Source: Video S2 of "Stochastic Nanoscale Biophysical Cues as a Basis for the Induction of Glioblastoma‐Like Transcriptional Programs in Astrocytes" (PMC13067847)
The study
The authors culture primary human fetal cortical astrocytes on glass coated with silica nanoparticles, giving random nanoscale roughness of defined size, and test how this roughness affects astrocyte shape, organisation, gene expression and interactions with other cells.

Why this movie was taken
It follows two separately labelled astrocyte populations on the same substrate (roughness Rq 12 nm). Astrocytes expressing BFP (blue; DAPI channel) were seeded first and cultured for 5 days to form spheroids. Astrocytes expressing tdTomato (red; AF594 channel) were then added. According to the paper, live imaging was done on the fourth day after this addition. Labels in the frame read "tdTomato-spheroids" (red) and "BFP-spheroids" (blue). Single-panel fluorescence view; both colours mark the cells' origin, not an activity. The printed clock runs from 0 to 16 h, although the paper's figure legend describes a 12 h experiment; the frame interval is not stated. Scale bar 200 µm.

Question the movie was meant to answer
How do the later-added red astrocytes and the earlier blue spheroids behave relative to each other over time, and does either population move or change?

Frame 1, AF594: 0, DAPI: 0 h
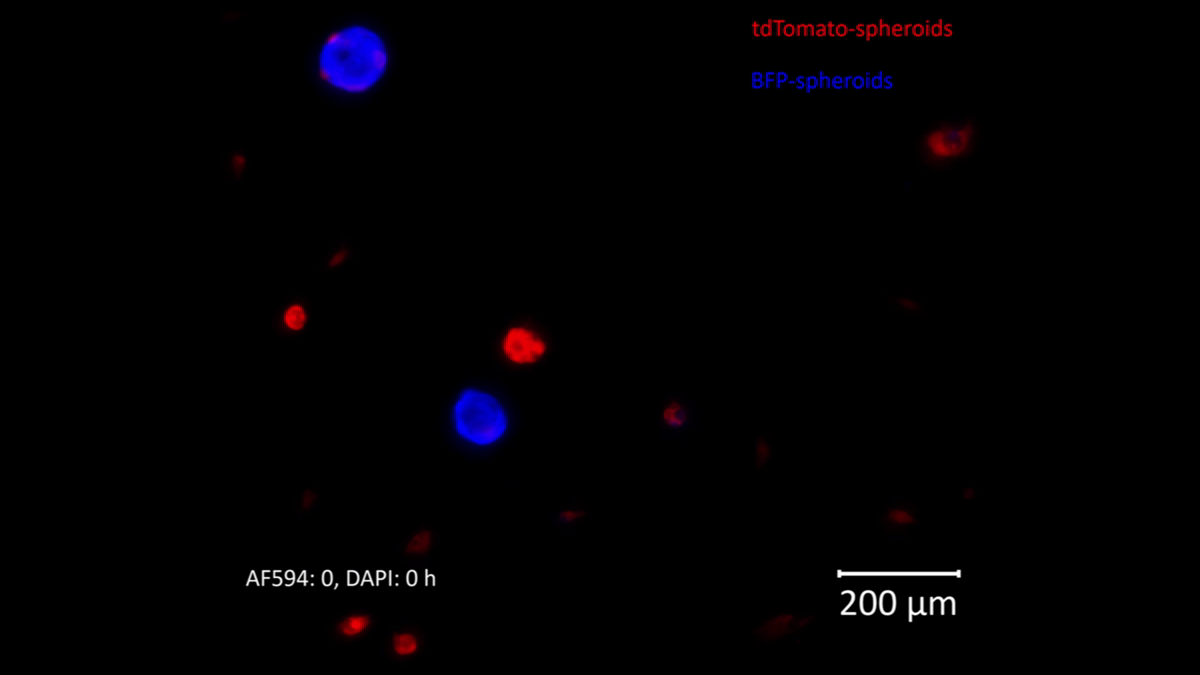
Human fetal cortical astrocytes divide their adhesion between the substrate, through integrins, and one another, through cadherins. When grip on the surface is weak or cell-cell cohesion strong, actomyosin tension generally rounds cells into compact aggregates. The 12 nm roughness probably shifts this balance, though a fluorescence view of cell origin cannot show adhesion directly. By adding tdTomato astrocytes to established BFP spheroids, the experiment asks whether newcomers join existing aggregates, build their own, or stay dispersed, and whether the spheroids themselves travel.

Four days after that addition, the BFP astrocytes are already consolidated: two compact, smooth-edged spheroids, roughly 90 and 110 µm across, hold nearly all the BFP signal. The tdTomato population is less uniform. One lobed cluster of about 70 µm, close to the lower BFP spheroid but separate from it, is probably several cells that have aggregated; smaller round bodies may be small clusters or single rounded cells, and dim, elongated ones are probably individual astrocytes attached to the surface.

Some mixing has probably begun. The larger BFP spheroid carries tdTomato patches at its rim, consistent with newcomers attached to its surface, and a few small tdTomato bodies include faint BFP signal. Overlap in projection could also produce this, and one frame cannot reveal movement.

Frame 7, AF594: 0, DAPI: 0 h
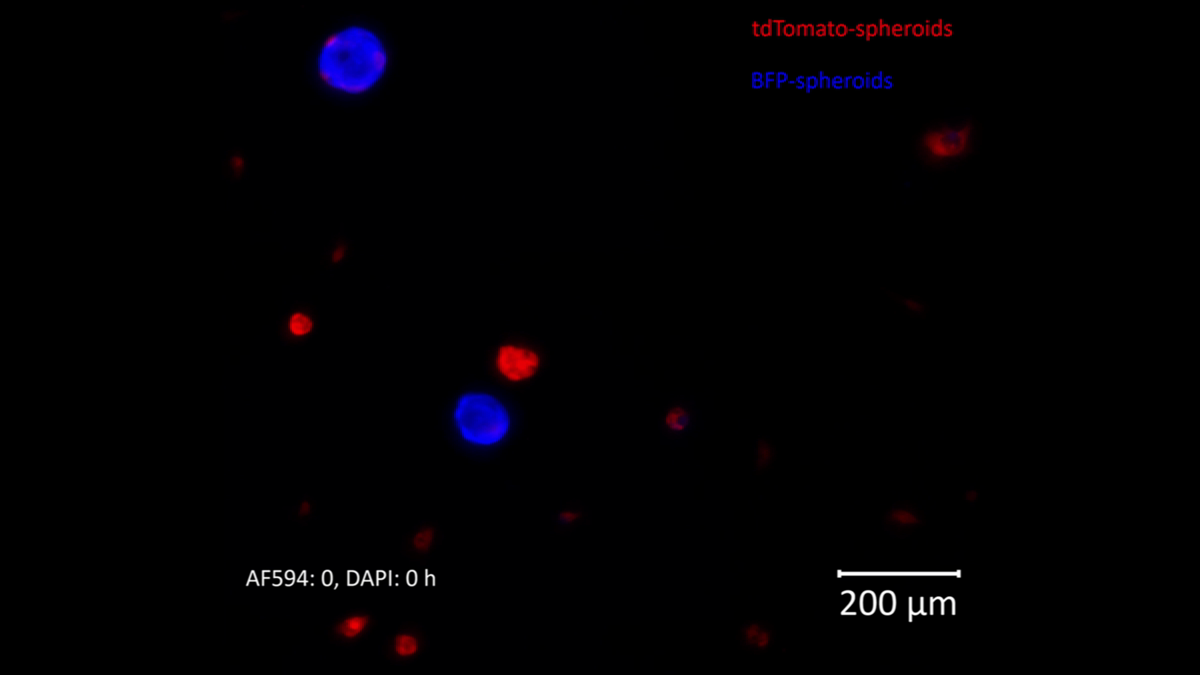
The tdTomato cluster is moving as a cohesive unit toward the lower BFP spheroid. It travels about 30 µm in this interval and roughly halves the gap between them, from about 60 to 30 µm, while the spheroid shifts only a few micrometres. The spheroid does turn on the spot, though, by roughly 15°, carrying a small tdTomato patch in it round toward its rim, so it is not firmly anchored even where it does not travel. Neighbouring bodies move by different amounts and in different directions, so stage drift does not explain the approach. The cluster's side lobe also becomes less distinct, so its cells are probably rearranging as cell-cell adhesion and actomyosin tension compact the group.

Traction from cells at its base, or tension through thin processes too dim to see here, could move the cluster. All of this happens in one imaging step, which the clock's pace puts at about 12 minutes; such a quick jump also fits a sudden release of tension or a disturbance of the medium, and one step cannot separate attraction from chance wandering.

Near the lower edge of the field, a dim, elongated tdTomato body shortens into a compact, two-lobed one. It probably releases some of its grip on the substrate, and may be two cells rather than one.  The larger BFP spheroid stays in place and keeps its tdTomato patches at the rim.

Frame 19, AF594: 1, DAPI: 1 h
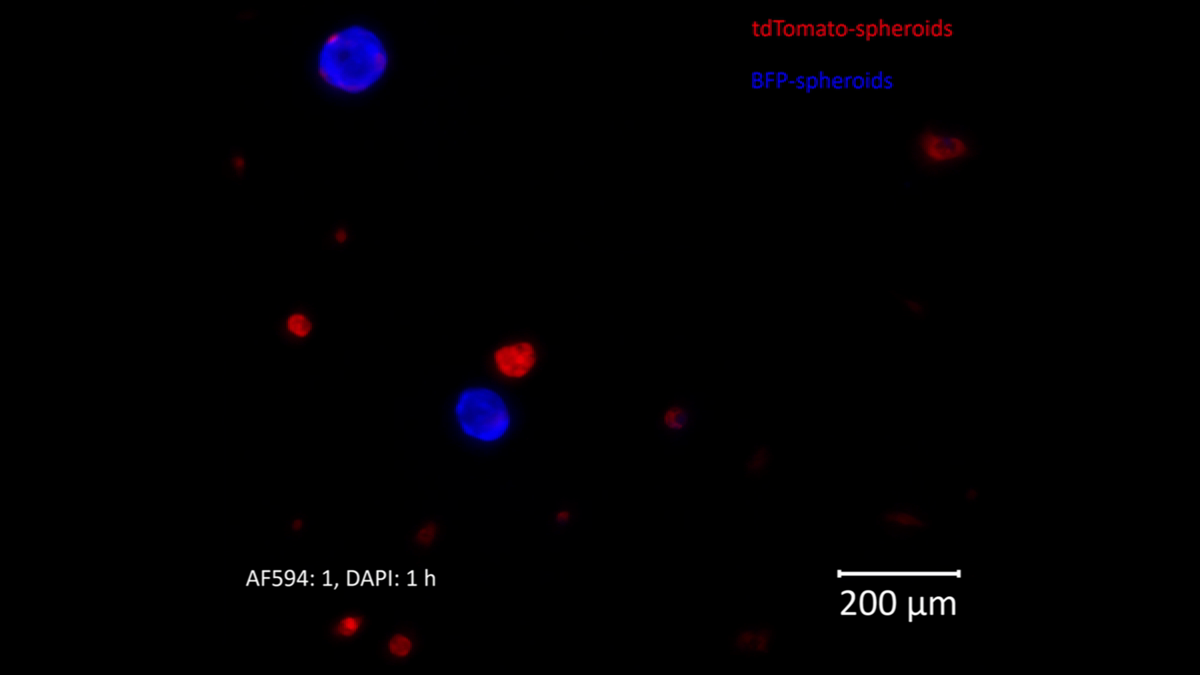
The cluster's approach to the lower BFP spheroid has nearly stalled. Their gap stays close to 30 µm because both aggregates now shift the same way: the spheroid moves about 9 µm toward the cluster, which itself retreats by slightly less. The larger BFP spheroid holds its position, so this is local movement, not stage drift. Thin processes could mechanically couple the pair, but none is visible and independent crawling remains possible. The last step therefore looks less like steady attraction of the cluster toward a fixed spheroid.

Some small tdTomato bodies, probably single astrocytes, travel farther: two move about 30 µm in different directions, suggesting individual motility without a shared target. One shortens as it moves, while another, toward the lower right, stretches into a thin spindle, consistent with cycles of protrusion, adhesion and retraction. The two-lobed body spreads apart again, so its earlier compaction was temporary. No new merger occurs, and both BFP spheroids remain compact.

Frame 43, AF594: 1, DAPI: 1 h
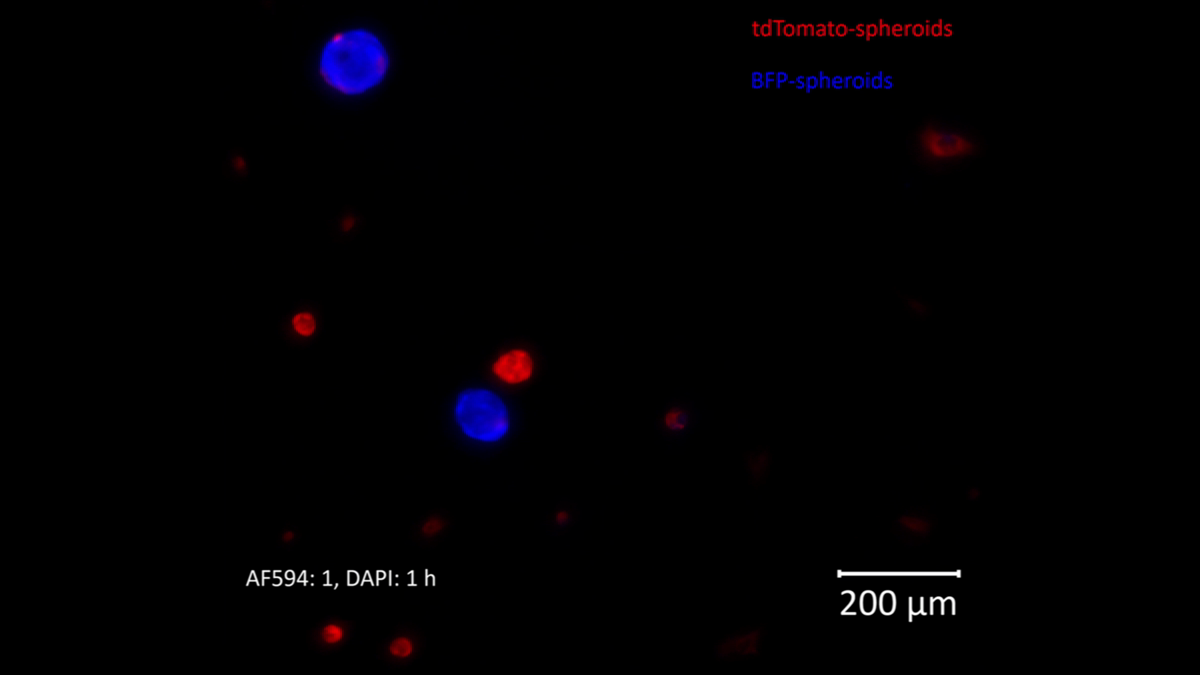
The tdTomato cluster resumes its approach to the lower BFP spheroid, so the stall was a pause. It advances about 10 µm, mostly late in the interval, and narrows the gap from roughly 25-30 µm to 15-20 µm while the spheroid barely moves. The cluster also rounds up, except for a blunt taper on its side nearest the spheroid, probably where cells are protruding or under tension. Stop-and-go progress fits repeated attachment and release at the cluster's base, but chance encounter still cannot be excluded.

Other tdTomato bodies do not share that heading. Near the lower edge, a bright tapered body rounds up as it travels about 30 µm away from its nearly stationary neighbour, so proximity alone does not bring cells together. The two-lobed body keeps spreading, and the thin spindle shortens again.

The lower BFP spheroid also carries a tdTomato patch at its rim, now more distinct, though a change in focus could explain this. Neither BFP spheroid loosens.

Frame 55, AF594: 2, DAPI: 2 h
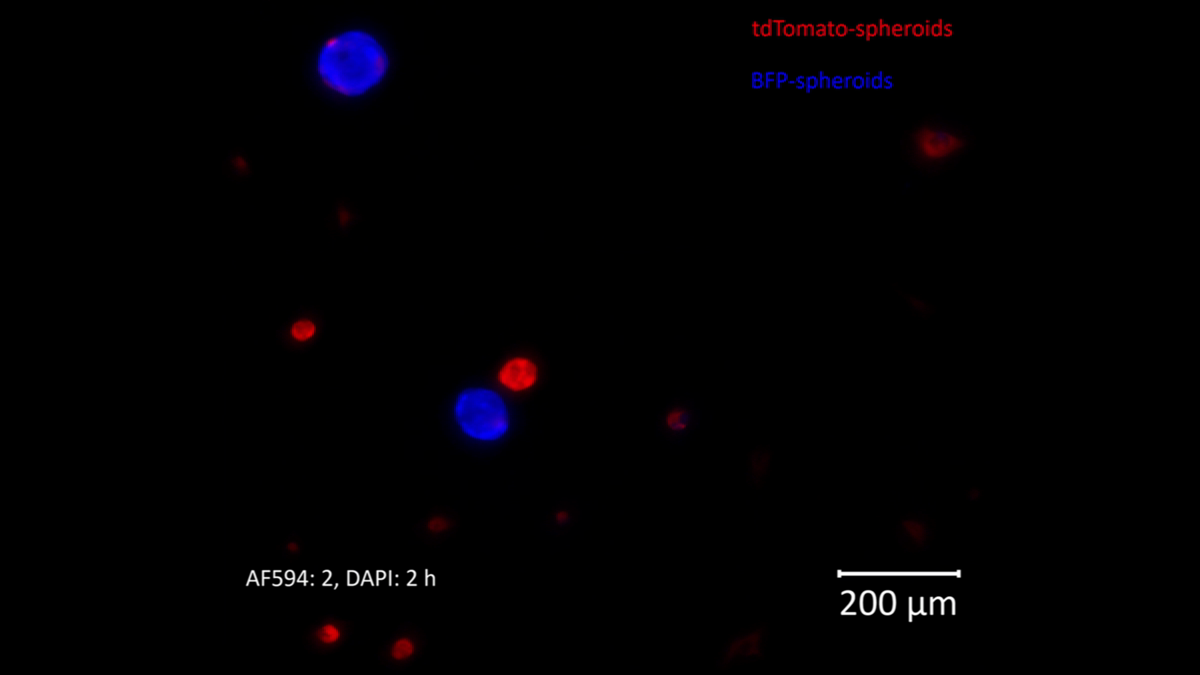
The tdTomato cluster edges closer to the lower BFP spheroid, but most of its movement is now sideways. It travels about 14 µm while the spheroid stays almost still, yet the gap narrows by only about 6 µm, to roughly 10 µm. A direct pull between their centres does not explain this path; traction from cells at the cluster's base, or off-centre tethers, probably contributes. The blunt taper becomes rounder, consistent with a temporary protrusion or tension being released. A dark gap still separates the labelled bodies, so fusion has not begun.

Elsewhere, tdTomato bodies continue to move and change shape independently. The large body at the upper right shortens and moves about 13 µm, leaving a tapered end behind that is probably a retracting tail. The former spindle at the lower right becomes triangular, suggesting new adhesion points rather than progressive rounding. Both BFP spheroids remain compact, with their tdTomato patches in place, so neither visibly rotates or disperses.

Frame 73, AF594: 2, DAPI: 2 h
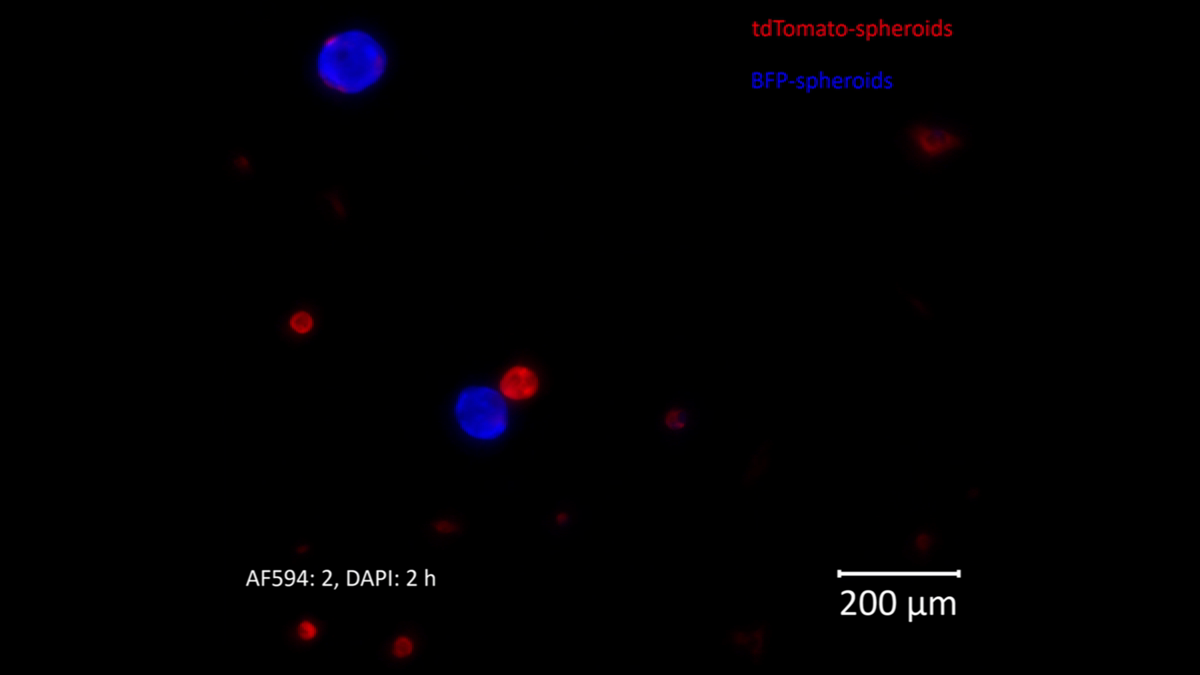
The tdTomato cluster now reaches the lower BFP spheroid, apparently the first contact between these two aggregates. It moves about 15 µm in total, most of it early, closing the roughly 10 µm gap, then almost stops once the edges meet, while the spheroid stays put. Stopping at contact fits early cadherin adhesion between their surface cells, but the spheroid may simply block the way, and a projection cannot rule out slight vertical separation. The contact remains narrow and both outlines stay rounded, with no sign of mixing: this is docking, not fusion.

Other tdTomato bodies continue independently. The bright one near the lower edge travels another 35 µm or so away from its neighbour, showing sustained motility without convergence. The triangular body at the lower right compacts as it moves about 20 µm, so its spread shape was temporary, while a dim body below the larger BFP spheroid stretches into a spindle, probably regaining substrate grip. That larger spheroid remains unchanged.

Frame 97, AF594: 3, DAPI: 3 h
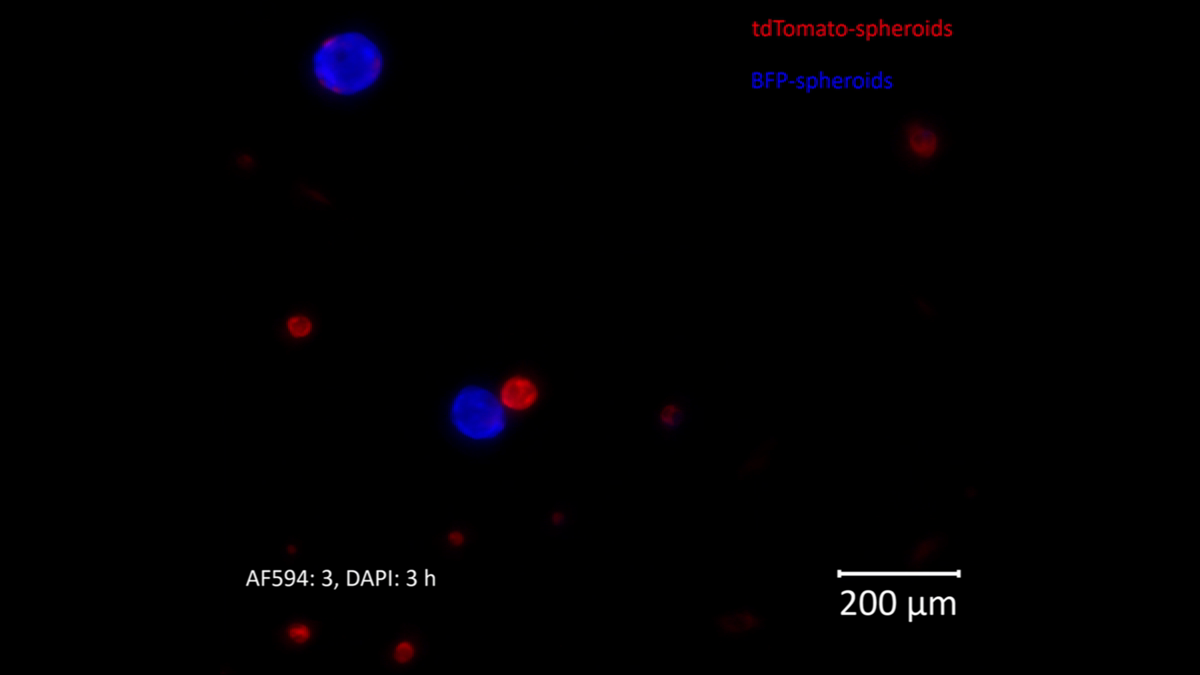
The tdTomato cluster stays docked but shifts along the lower BFP spheroid's surface. It slides or rolls about 15 µm around the rim, mostly late in the interval, while their centre-to-centre distance barely changes. A spheroid acting only as an obstacle could still be skirted this way, but sustained contact favours weak, renewable cadherin adhesion, with traction at the cluster's base probably driving the movement. The cluster moves toward the spheroid's tdTomato-marked side without reaching that patch, so any preference for it is speculation. The contact remains narrow and both outlines stay round, so fusion has not begun.

The BFP spheroids move only a few micrometres together, probably stage drift. Free tdTomato bodies keep alternating between spreading and rounding: the upper-right one retracts its tapered end early, and the spindle below the docked pair later rounds as it travels about 30 µm. Meanwhile, a compact body at the lower right elongates. Their grip on the substrate is therefore probably still reversible.

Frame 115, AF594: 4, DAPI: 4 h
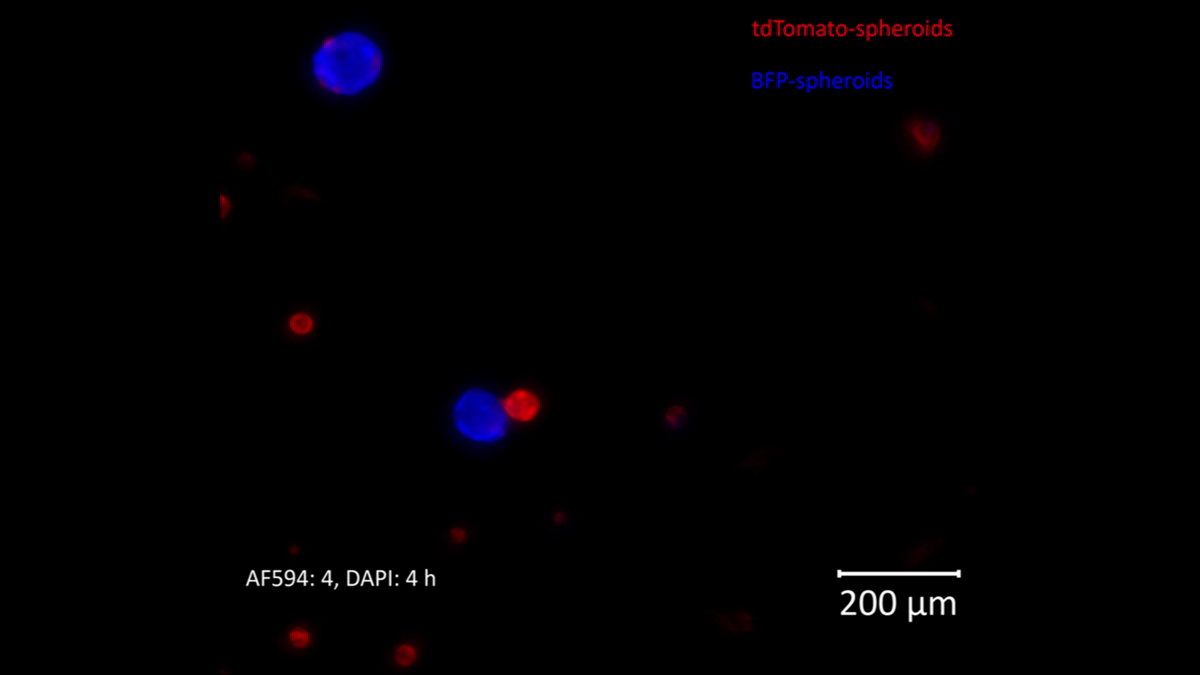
The docked tdTomato cluster and lower BFP spheroid now turn together. Early in the interval the cluster swings roughly another 15 µm around the spheroid, by about 11°, and the spheroid itself turns by a similar angle the same way over the interval: the tdTomato patch that marks its surface, and the texture of its BFP signal, both go round with it. The cluster was previously sliding over a spheroid that did not turn, so this shared rotation is the first sign that force passes across the contact. It makes simple obstruction less likely and adhesion, probably cadherin-based, more likely. The cluster then holds its position, and its side facing the spheroid draws into a short taper that meets the surface, with their centres slightly closer. Cells at the junction are probably extending protrusions or being pulled as adhesion strengthens and cortical tension acts across it. The contact is still narrow and the labels stay in separate domains, so this is firmer docking at most, not fusion. Because the patch turns too, the cluster comes no nearer to it.

Another tdTomato body enters the field at its left edge, so tdTomato astrocytes are still travelling. The body to the left of the docked pair rounds up with little displacement, while the upper-right one becomes more irregular. Both BFP spheroids remain compact and nearly stationary.

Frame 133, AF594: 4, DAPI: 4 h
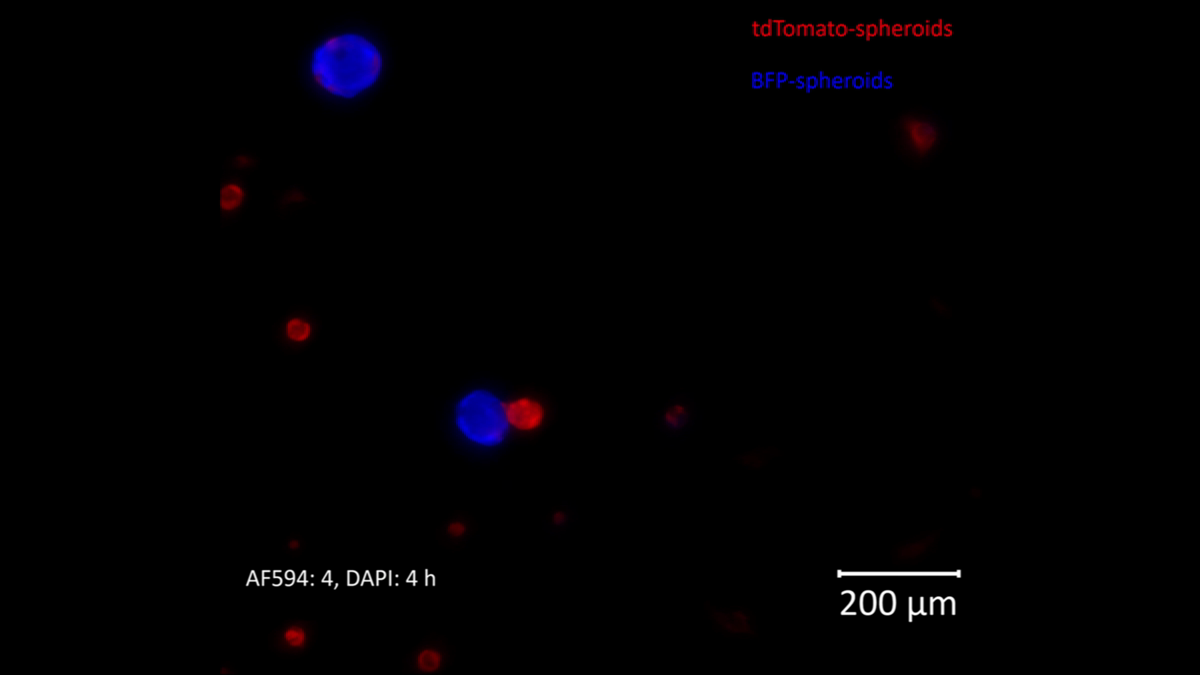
The tdTomato cluster and lower BFP spheroid keep turning together. The cluster swings another 10 µm or so around the spheroid, about 9°, then stops in the later part of the interval, while the spheroid rotates 11-15° the same way, as its tdTomato patch and BFP texture show. Their centre-to-centre distance hardly changes. The taper becomes more pronounced and is left on the trailing side as the cluster's body moves past it. A second episode of shared turning, with a strained-looking taper, supports a persistent adhesive attachment, probably cadherin-based, with actomyosin tension drawing out the junctional cells; a passive obstacle explains it poorly. The cluster has not closed on the spheroid's tdTomato patch, which rotates ahead of it. The contact remains narrow and the populations unmixed.

The body at the left edge comes almost fully into the field, and the bright one near the lower edge travels about 40 µm further from its nearly stationary neighbour. Both stay round, so displacement does not require the elongated shape. The dim spindle below the larger BFP spheroid shortens into a triangle, consistent with partial release of its adhesions. Both BFP spheroids remain compact.

